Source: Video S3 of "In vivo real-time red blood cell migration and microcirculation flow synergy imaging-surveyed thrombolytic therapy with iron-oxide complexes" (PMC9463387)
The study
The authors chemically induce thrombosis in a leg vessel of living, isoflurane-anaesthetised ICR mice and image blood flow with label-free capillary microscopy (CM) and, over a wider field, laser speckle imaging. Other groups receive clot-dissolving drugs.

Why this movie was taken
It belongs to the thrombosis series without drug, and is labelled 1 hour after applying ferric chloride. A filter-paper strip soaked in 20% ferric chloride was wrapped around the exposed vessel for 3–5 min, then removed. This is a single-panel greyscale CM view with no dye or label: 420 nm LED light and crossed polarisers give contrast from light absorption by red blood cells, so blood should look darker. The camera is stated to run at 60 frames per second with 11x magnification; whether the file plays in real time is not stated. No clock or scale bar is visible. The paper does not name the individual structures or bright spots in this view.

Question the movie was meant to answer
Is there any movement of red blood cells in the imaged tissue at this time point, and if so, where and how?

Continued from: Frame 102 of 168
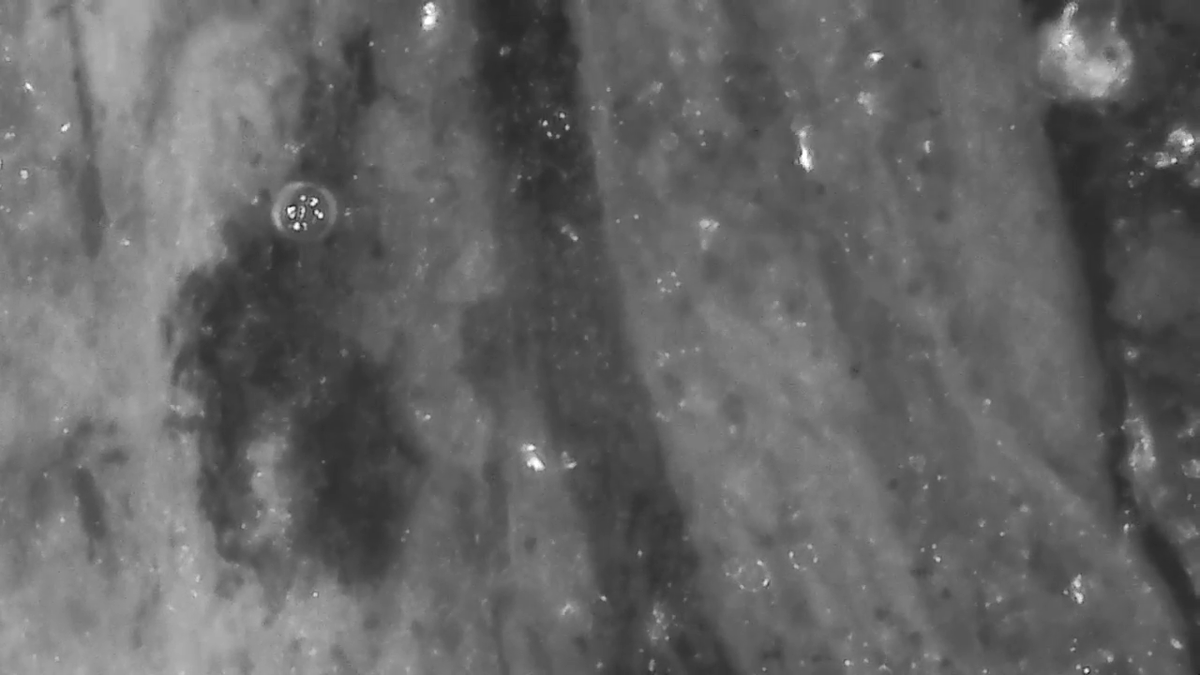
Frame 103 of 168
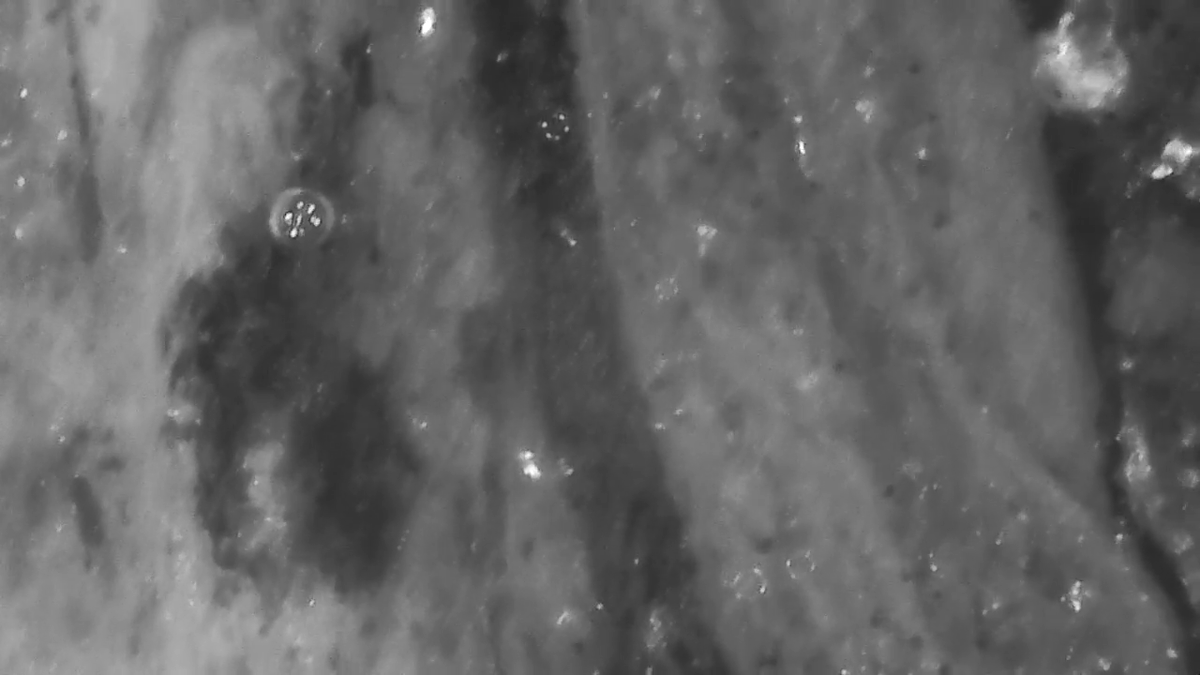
The limb steps again, obliquely and mostly along the main vessel, ending the near-rest noted before, and the blood in the vessels still shows no movement of its own. The main band, ragged patch, short streaks and muscle on both sides shift together within this one frame step. A weak muscle twitch or slipping mount remains more likely than blood flow, which would not carry the muscle with it.

Against the moving tissue, the band's paler stretch stays beside the same muscle and the small streaks keep their gaps, still fitting trapped red cells. A narrow dark strip along the far muscle's edge also keeps its outline; it could be another blood-filled vessel or a shadowed groove, and shows no passing cells. Several free dark bodies over the muscle lag the step, as loose cells in fluid would.

The ring-like cluster over the main band hardly moves while the tissue slides beneath it, which supports a bubble or droplet in the surface fluid. Fine texture softens again, so fading specks are not evidence of cells leaving. Flow in a featureless column remains untested.

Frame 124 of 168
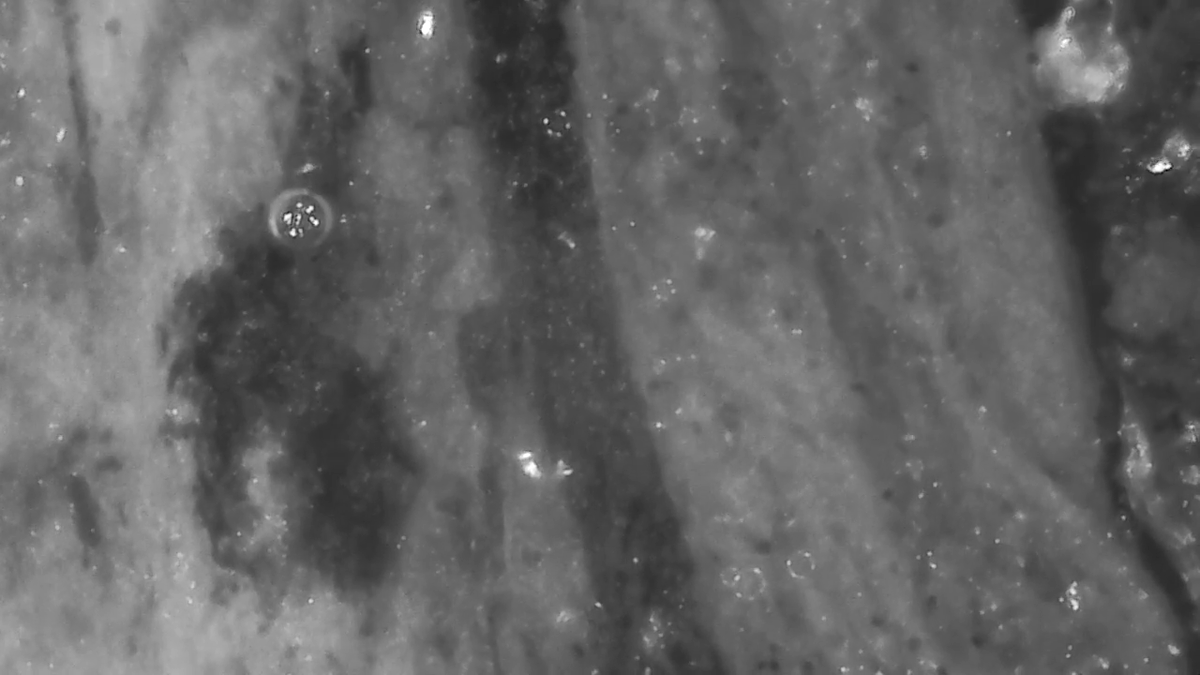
The leg comes almost to rest, and this separates two behaviours: blood in the vessels stays still, while free dark bodies, probably red cells, wash to and fro outside them. After the limb's readjustment by about frame 107, tissue drifts very little. The bodies move toward the patch and along the far muscle until about frame 112, then creep back the other way by frame 124. They do so over the tissue on both sides of the main vessel, so they probably share a fluid layer rather than a blood vessel, and limb motion this small cannot create the effect.

In this quiet stretch the band's darker and paler regions, the small streaks' ends and gaps, and the patch's border and pale island all stay put. The band's margins are steady too, whereas in this study's recording before ferric chloride the edge of the main blood column keeps changing from frame to frame. That strengthens the case for trapped blood, probably behind or within thrombus, though the dense core looks featureless in both recordings and slow creep could escape notice.

The bright points over the band stay within it rather than streaming along it. Several repeat the ring of points inside the round body beside the patch, supporting droplets or bubbles reflecting the lamp.

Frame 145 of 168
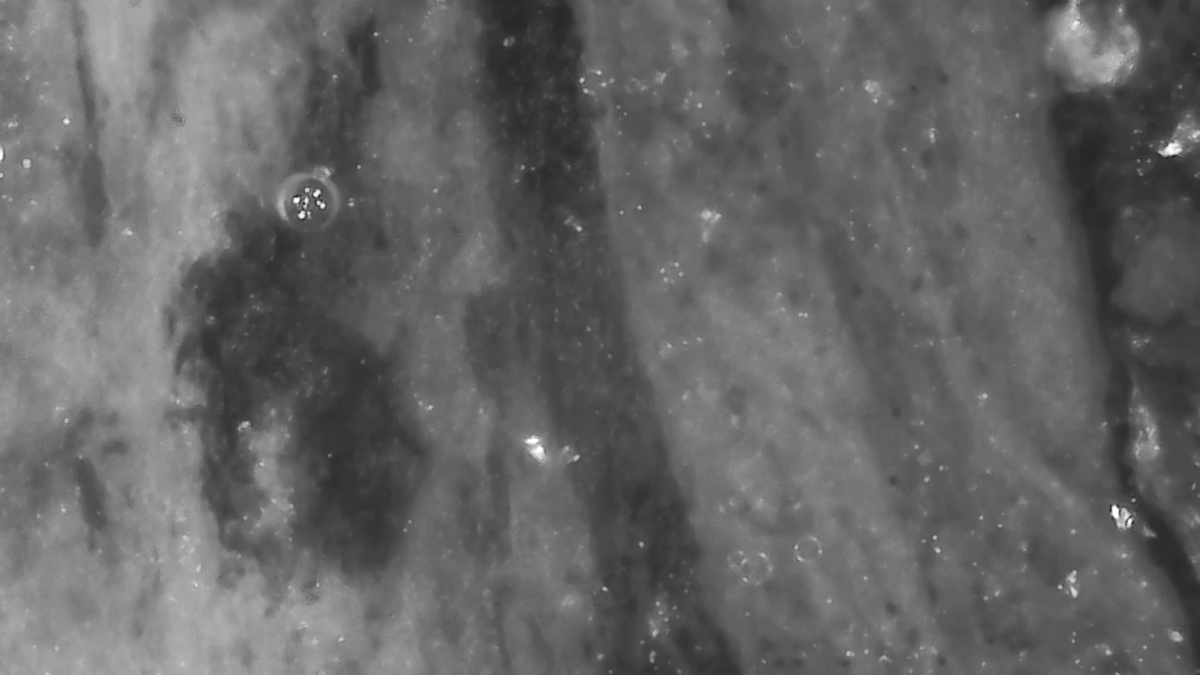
Free dark bodies, probably red cells, stream again toward the patch and along the far muscle, while the blood inside the vessels shows no transport. Over the pale tissue several arrive from about frame 128 and approach the patch by frame 140. Over the muscle and between patch and main band they drift the same general way along the main vessel, by up to about two fifths of that vessel's width, and farther at the far edge. The limb moves the opposite way, so it does not carry them. No column or wall marks a path, so fluid outside the vessels is the likeliest carrier; debris remains possible for any one body.

The limb rests until about frame 131, then shifts in small steps, mostly along the main vessel, and slows by about frame 141. The muscle, main band and ragged patch share this shift. Within it, the band's paler stretch and the small streaks' gaps keep their places, as expected for thrombosed vessels holding trapped blood.

The ring-like cluster travels farther than the tissue and slides from inside the main band to its edge, obliquely to the vessel's course. Blood should stay within the wall, so this supports a bubble or droplet in surface fluid.

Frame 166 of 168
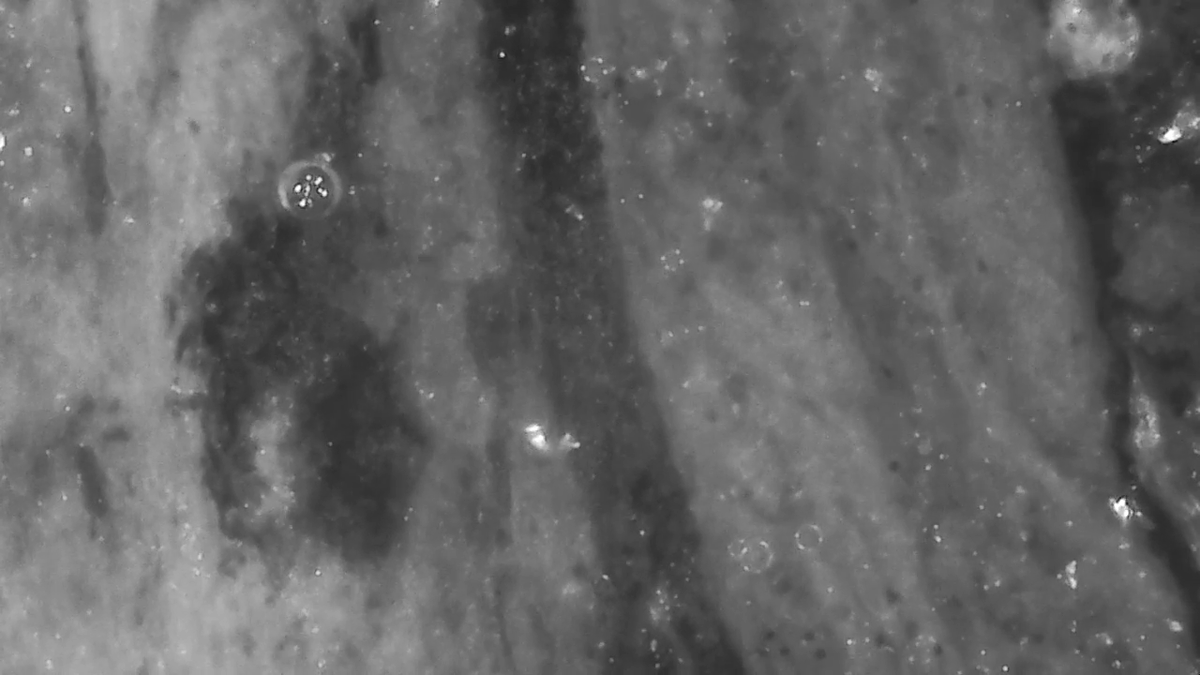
The free dark bodies, probably red cells, pause and then move on toward the patch and along the far muscle, while the vessel blood stays trapped. Over the pale tissue they hover until about frame 149, slip back slightly around frames 150–152, and resume their approach to the patch by about frame 157. Most of those over the tissue between patch and band, and over the far muscle, advance in step, fastest near the far edge, but two over the muscle drift backward. Such mostly shared, stop-and-go motion over open tissue suggests a fluid current; debris among them cannot be excluded.

The leg rests until about frame 149, steps along the main vessel by frame 152, makes a smaller adjustment by frame 159, then holds nearly still. The muscle, main band and patch share that shift. The band's paler stretch and the small streaks' blunt ends keep their places relative to the tissue before and after it, so trapped blood in thrombosed vessels remains the best reading. The patch keeps its border and pale island, without visible bleeding or dissolution.

The view therefore supports local stasis inside the vessels together with movement of single cells outside them, but slow or uniform flow in the packed main band remains unproven either way.

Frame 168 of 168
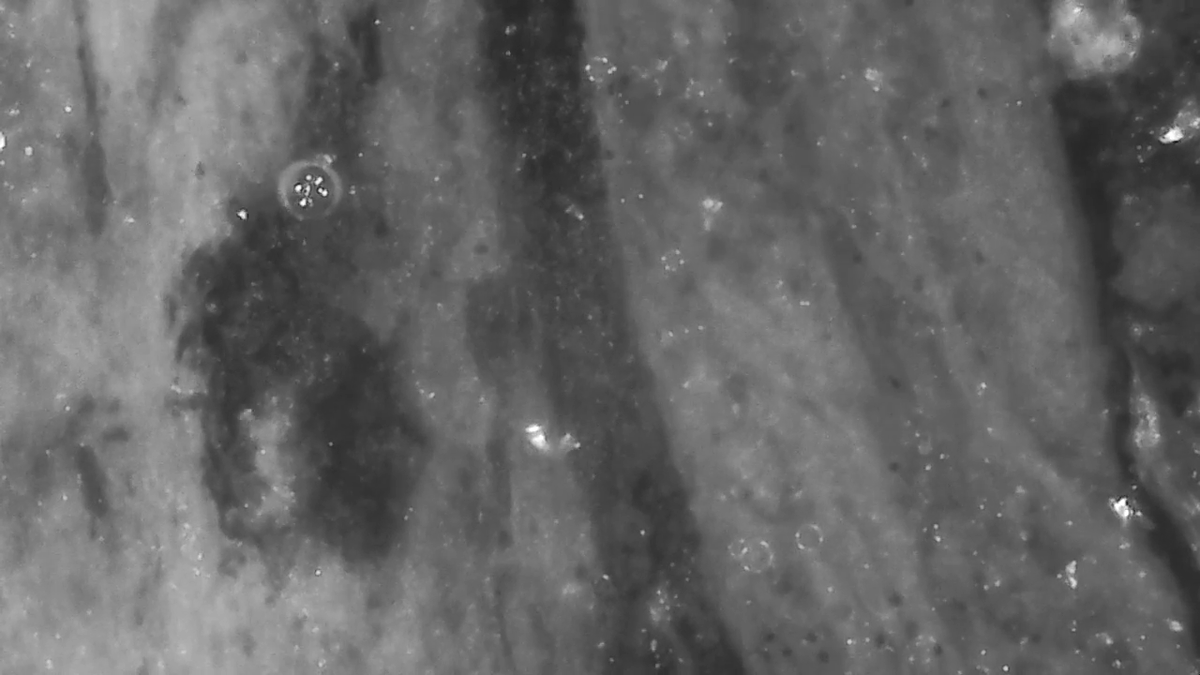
The blood inside the vessels ends the sequence with no visible passage, while free dark bodies, probably red cells, still move over a leg that is almost perfectly still. Muscle, main band and ragged patch stay in register, so limb motion cannot explain these bodies or hide obvious flow. Several dark bodies show over the pale tissue at the end; one of them advances toward the patch, roughly parallel to the main vessel, and slows. They are dark, similar in size and follow no blood-filled path, which fits loose red cells or small clumps in fluid outside the vessels better than flow through a capillary. A bright fleck at the patch's upper margin, blurred into a streak by its speed and then a compact point farther toward the pale tissue, takes a different course and is probably a reflecting droplet or debris.

The band's paler stretch, the small streaks' ends and the patch's border remain fixed. Across the movie, this supports thrombotic stasis in the vessels an hour after injury, alongside single-cell movement outside them; very slow or featureless flow in the packed column remains unexcluded.

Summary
In healthy vessels, pressure drives red cells over an endothelium that keeps platelets and coagulation quiet. Ferric chloride strips that lining; in other work red-cell lysis contributes and platelet aggregation occludes the vessel (PMC4116643). Haemoglobin's light absorption makes blood dark here, so the long band is probably the main vessel and the short streaks small vessels.

Over 168 frames (about 2.8 s if played in real time), two things happen. The leg moves repeatedly: along the vessel in frames 1–43, across it in about 52–73, back along it in 77–81, then in steps at 85–91, 93–95, 103–104, 131–141 and 151–157. Muscle, band, patch and streaks share these shifts, and relative to the tissue the blood in the vessels stays put. Meanwhile small dark bodies, about an eighth of the main vessel's width and probably single red cells or small clumps, move outside the vessels from the first frames to the last. No clot growth, bleeding or dissolution was visible.

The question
Yes, with a limit on identity. Dark, cell-sized bodies move over the pale tissue beside the ragged patch, over the tissue between patch and band, and over the far muscle. They run mostly toward the patch and along the main vessel, reverse at about frames 52–61, 91–102 and 112–124, and stream forward again in 125–145 and 152–168. At their fastest they cover about a quarter of the main vessel's width per frame. They follow no visible vessel and much of the field shares a direction, so they are probably carried by fluid outside the vessels; debris cannot be excluded without a label.

Inside the vessels I saw no red-cell movement. The best test is frames 107–124, when the limb is quiet and the band's pattern and margins hold still. In the recording before ferric chloride, the edge of the main blood column keeps changing, which supports thrombotic stasis here. The column's dense core looks featureless in both, so slow or uniform flow remains unexcluded. That earlier recording also shows similar dark bodies streaming over the muscle, so they need not result from the injury.

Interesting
The free dark bodies reverse together over tissue on both sides of the main vessel. I think they are loose red cells in a fluid film stirred by limb movement or breathing. I am fairly sure they lie outside the visible vessels, less sure that they are red cells, and unsure of the driver. Labelled red cells, rinsing or covering the surface, and a respiratory trace would test each point.

The main band stays paler midway throughout. This could be a platelet- and fibrin-rich, red-cell-poor thrombus, a narrowed lumen, or overlying tissue. I have low confidence in the clot reading; platelet and fibrin labelling, then sections of the same site, would test it.

The ragged patch keeps its border and pale island. It could be leaked blood, clot or iron-stained tissue. I am fairly sure it is fixed in place, but not of its composition; histology with red-cell and iron stains would separate these.

The ring-like cluster slides onto the band in about frames 91–97 and returns to its edge by 140. Early on it runs against the dark bodies and crosses the vessel's border, so it is probably a bubble or reflection at the surface. Drying or covering the surface would test this.

